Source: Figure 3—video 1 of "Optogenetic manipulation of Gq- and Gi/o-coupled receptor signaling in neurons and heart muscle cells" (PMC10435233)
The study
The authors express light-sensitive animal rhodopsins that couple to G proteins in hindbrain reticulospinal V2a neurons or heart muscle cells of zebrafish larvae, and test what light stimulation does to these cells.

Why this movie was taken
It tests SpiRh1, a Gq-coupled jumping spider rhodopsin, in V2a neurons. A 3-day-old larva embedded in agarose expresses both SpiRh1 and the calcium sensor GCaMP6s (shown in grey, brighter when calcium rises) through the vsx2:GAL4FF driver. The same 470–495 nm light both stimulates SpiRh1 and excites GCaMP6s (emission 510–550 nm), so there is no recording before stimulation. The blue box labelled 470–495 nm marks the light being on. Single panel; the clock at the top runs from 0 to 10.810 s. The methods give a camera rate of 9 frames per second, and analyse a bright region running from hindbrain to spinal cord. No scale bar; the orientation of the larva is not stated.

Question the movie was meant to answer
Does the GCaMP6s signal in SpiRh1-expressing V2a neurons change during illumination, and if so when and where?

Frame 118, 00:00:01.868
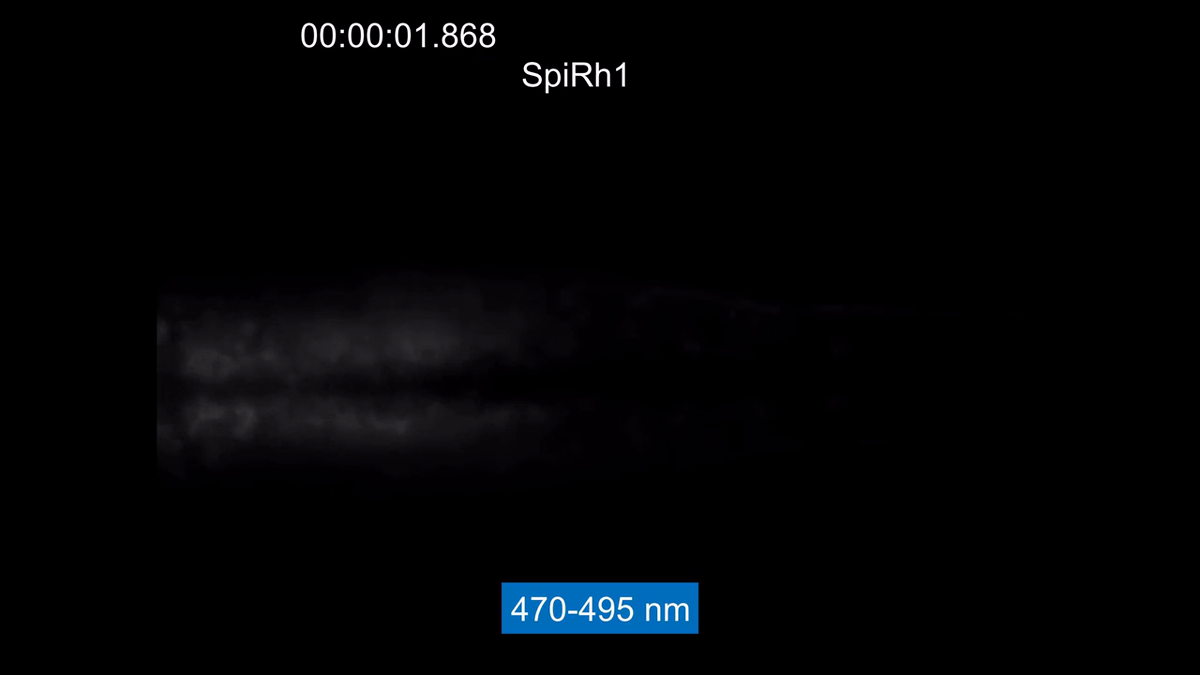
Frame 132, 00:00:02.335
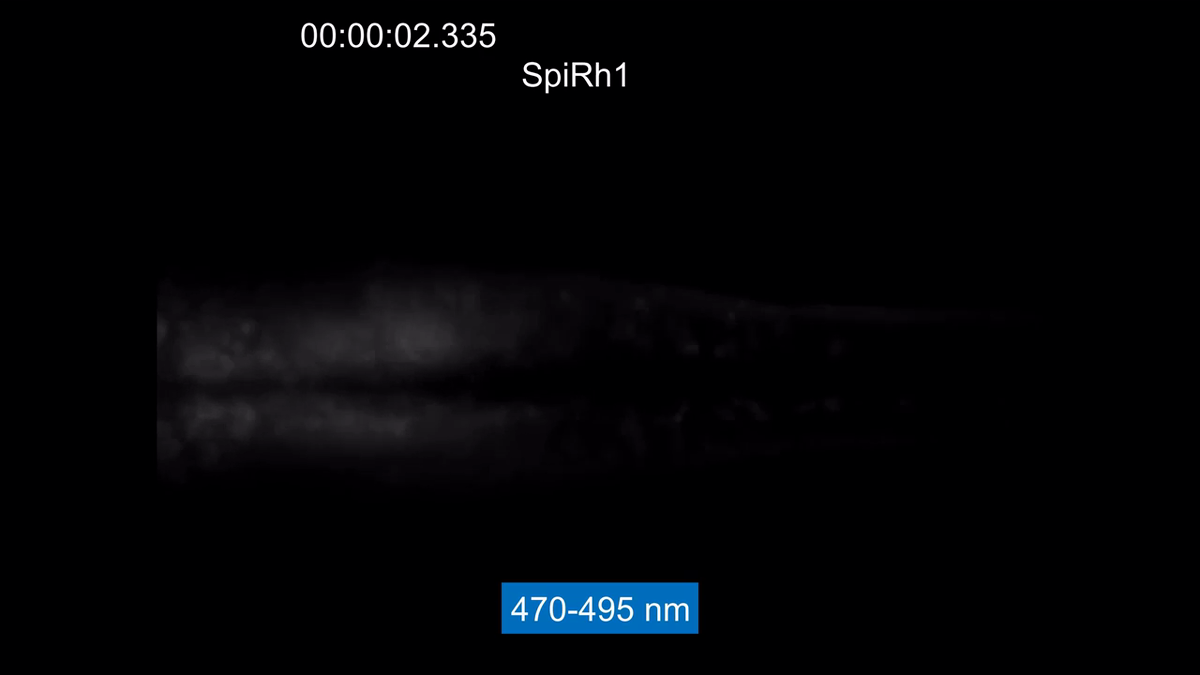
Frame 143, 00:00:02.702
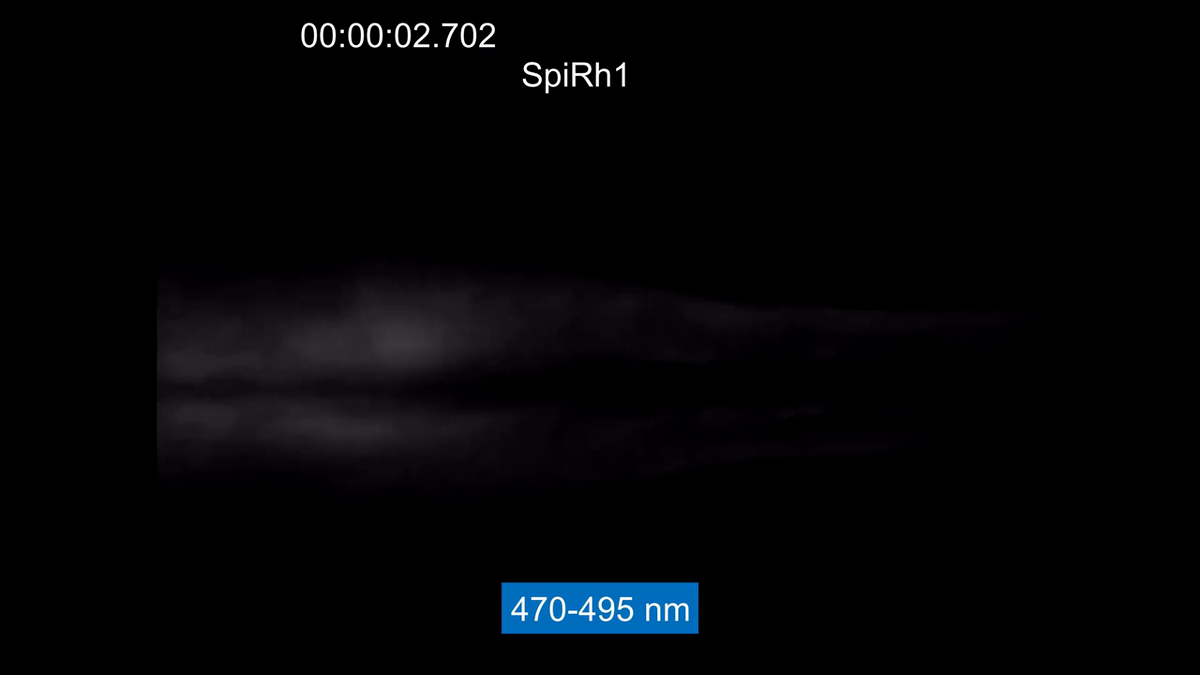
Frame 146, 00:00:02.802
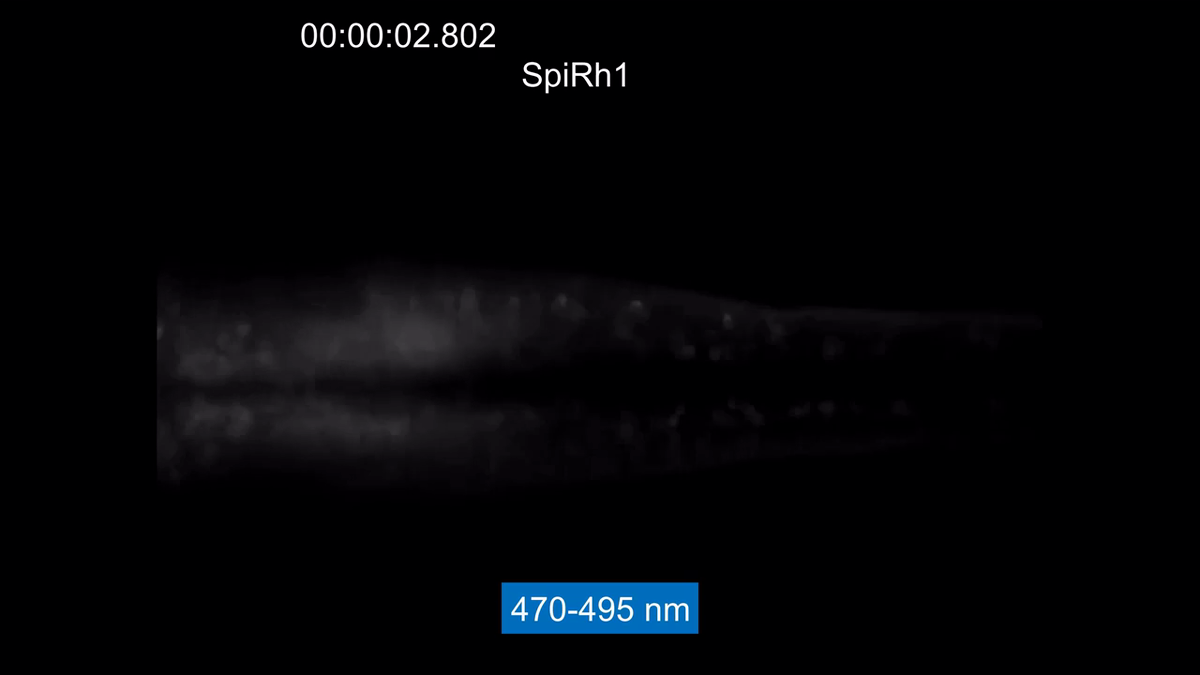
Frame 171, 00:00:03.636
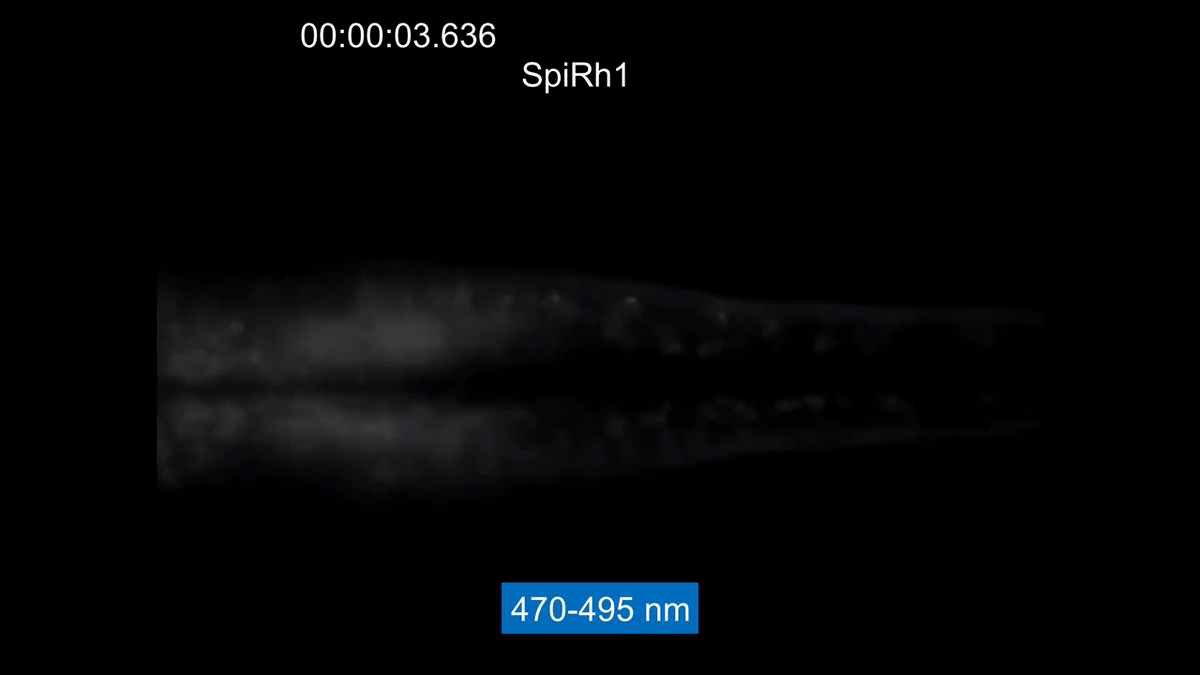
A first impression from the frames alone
The light response starts on one side, as a step in a local patch. Seen: after about 1.8 s near the starting level, GCaMP6s rises between 1.835 and 1.868 s in one patch and in a few same-side spinal somata. The cells do not move and the opposite column does not change. A steeper rise follows by 2.335 s, and the opposite column makes its main gain only from about 3.4 s. Established: Gq signalling acts through phospholipase C and IP3 and is slower than a channel opsin. Inference: light reaching both sides would be expected to activate both gradually, so a stepwise one-sided start suggests a threshold event, such as local store release or recurrent firing in one cluster. It may instead reflect unequal SpiRh1 dose, a spontaneous turn-like command, or uneven illumination.

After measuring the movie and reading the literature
Light-driven swim neurons switch on one side first
In one fish larva, in one recording, calcium in light-sensitive swim-command neurons showed no rise for about 1.7 seconds of light, then jumped first in one patch on one side of the hindbrain, with the other side following within about half a second.

What cannot be said comes first. This is one trial of one larva. No second SpiRh1 recording, no rhodopsin-negative sibling movie and no expression map is available here, so neither the cause of the asymmetry nor whether the leading side is fixed can be tested. In the one comparable movie, SpiRh1[S186F], the onset is two-sided, though biased: before movement +3.9% on one side and +1.4% on the other.

What is seen is solid. Under constant blue light, hindbrain V2a calcium did not rise for about 1.7 s. Then the upper side gained 4.5% and 29.8% in two successive camera samples (1.77 and 1.87 s), while the lower changed by -0.3% and +0.7%; in 37 quiet samples neither side ever rose by more than 0.8%. The gain sat in a caudal hindbrain patch. The file is a 30 fps export of a 9 fps recording, so the 'instant' step is one exposure interval.

The first reader's account needs two corrections. The same-side spinal signal was not somata but a continuous line at the lateral margin; soma rows were unchanged then, with the caution that spinal pixels lie near the display floor. And the opposite side did not wait until 3.4 s: it began to rise at about 2.0-2.1 s and clearly by 2.4 s.

Movement began at 2.24 s, so the first step precedes it. The later ones do not: 5 of 6 rising episodes coincide with movement. The upper side leads 5 of 6, including both that start from quiet; the lower leads once, at 3.44 s.

My best guess, at about 55%, is that slow Gq drive brought the network to threshold and one side fired first, sending a command down its own side. V2a axons are ipsilateral, and many V2a neurons fire in turns to their own side, in part coupled by gap junctions. Firing, and the reading of the margin as axons, are inferences. The count of 5 in 6 speaks for a fixed left-right difference, which I put at 20%; store release without firing and a spontaneous motor event get about 10% each. One control larva in Fig 3F rises late, though SpiRh1 traces rise seconds earlier.

The source paper plots the delayed, jagged response in Fig 3F but pools both sides in one region; its Fig 3 supplements show only behaviour. The nearest known work maps one-sided V2a steering activity in natural bouts. What is left as new is a one-sided onset under light given to both sides, in one recording. Per-side traces from the authors' six SpiRh1 trials would settle whether it recurs.

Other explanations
1. Fixed left-right difference (SpiRh1 or GCaMP dose, or excitability) letting one side cross threshold first (about 20% as sole cause; may add to the best explanation). FOR: upper leads 5 of 6 episodes and 2 of 2 from quiet. AGAINST: lower leads at 3.44 s; starting brightness is similar (15.5 and 14.5), though GCaMP brightness is not SpiRh1 dose.
2. Cell-autonomous IP3/store release in one cluster without firing (about 10%). FOR: the delay. AGAINST: a same-side margin at least 300 px long lights within one sample. Not tested.
3. Spontaneous motor event unrelated to SpiRh1 (about 10%). FOR: one control larva in Fig 3F rises after about 8 s. AGAINST: SpiRh1 traces turn up at about 1.2-3.5 s, no control does.
4. GCaMP in muscle, or movement/focus (about 5% for the first step). AGAINST: almost no shift at onset. FOR, for the later steps: 5 of 6 episodes move, so their side comparison is weaker.
5. Uneven illumination or codec: constant light cannot turn on one side at 1.8 s; the update interval exaggerates abruptness, but the opposite side is a control in the same frames. Excluded as cause of the timing difference.

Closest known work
NEAREST: PMC10545542 (opened, passages read). Same: calcium imaging of hindbrain V2a neurons, with steering neurons distributed ipsilateral to the turn in r2-r6 and rostral medulla. Differs: spontaneous or MLR-evoked bouts, not Gq drive. Left as new: the one-sided onset after a delay under light given to both sides.
PMC3752323 (opened): most vSPNs (Chx10) silent in contralateral and active in ipsilateral turns.
PMC11968878 (opened): V2a and V0d steering neurons, gap-junction coupled, fire together in ipsilateral turns; 12-14 dpf. A possible reason for abrupt one-sided recruitment.
PMC6449084 (opened): ipsilateral V2a axons; dorsal V2a neurons fire mainly on the side of the leading motor burst in escapes.
PMC10435232 (opened): sister paper; the passages found give V2a behaviour, and GCaMP only in heart.
PMC6292811 and PMC6401594 (abstract openings only): slow build-up before swimming in tadpoles; single hindbrain dINs recruiting others.
No report of a one-sided onset under Gq-opsin drive of V2a neurons was found in 7 searches.

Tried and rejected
Codec step as cause: opposite side flat across the same updates. Movement as cause of the first step: it follows by about 0.4 s. Bleaching or lamp change: opposite side declines smoothly up to onset. Saturation: signal far below 255. Same-side soma activation at 1.87 s: not found, while the same rows brighten by 2.34 s. My earlier wording that bouts 'alternate' is dropped: the count is 5 upper, 1 lower. My earlier 'mild' bias for S186F is replaced by numbers: about 2-3 fold. Turn direction from Fig 2 video 2: different larva, no calcium.

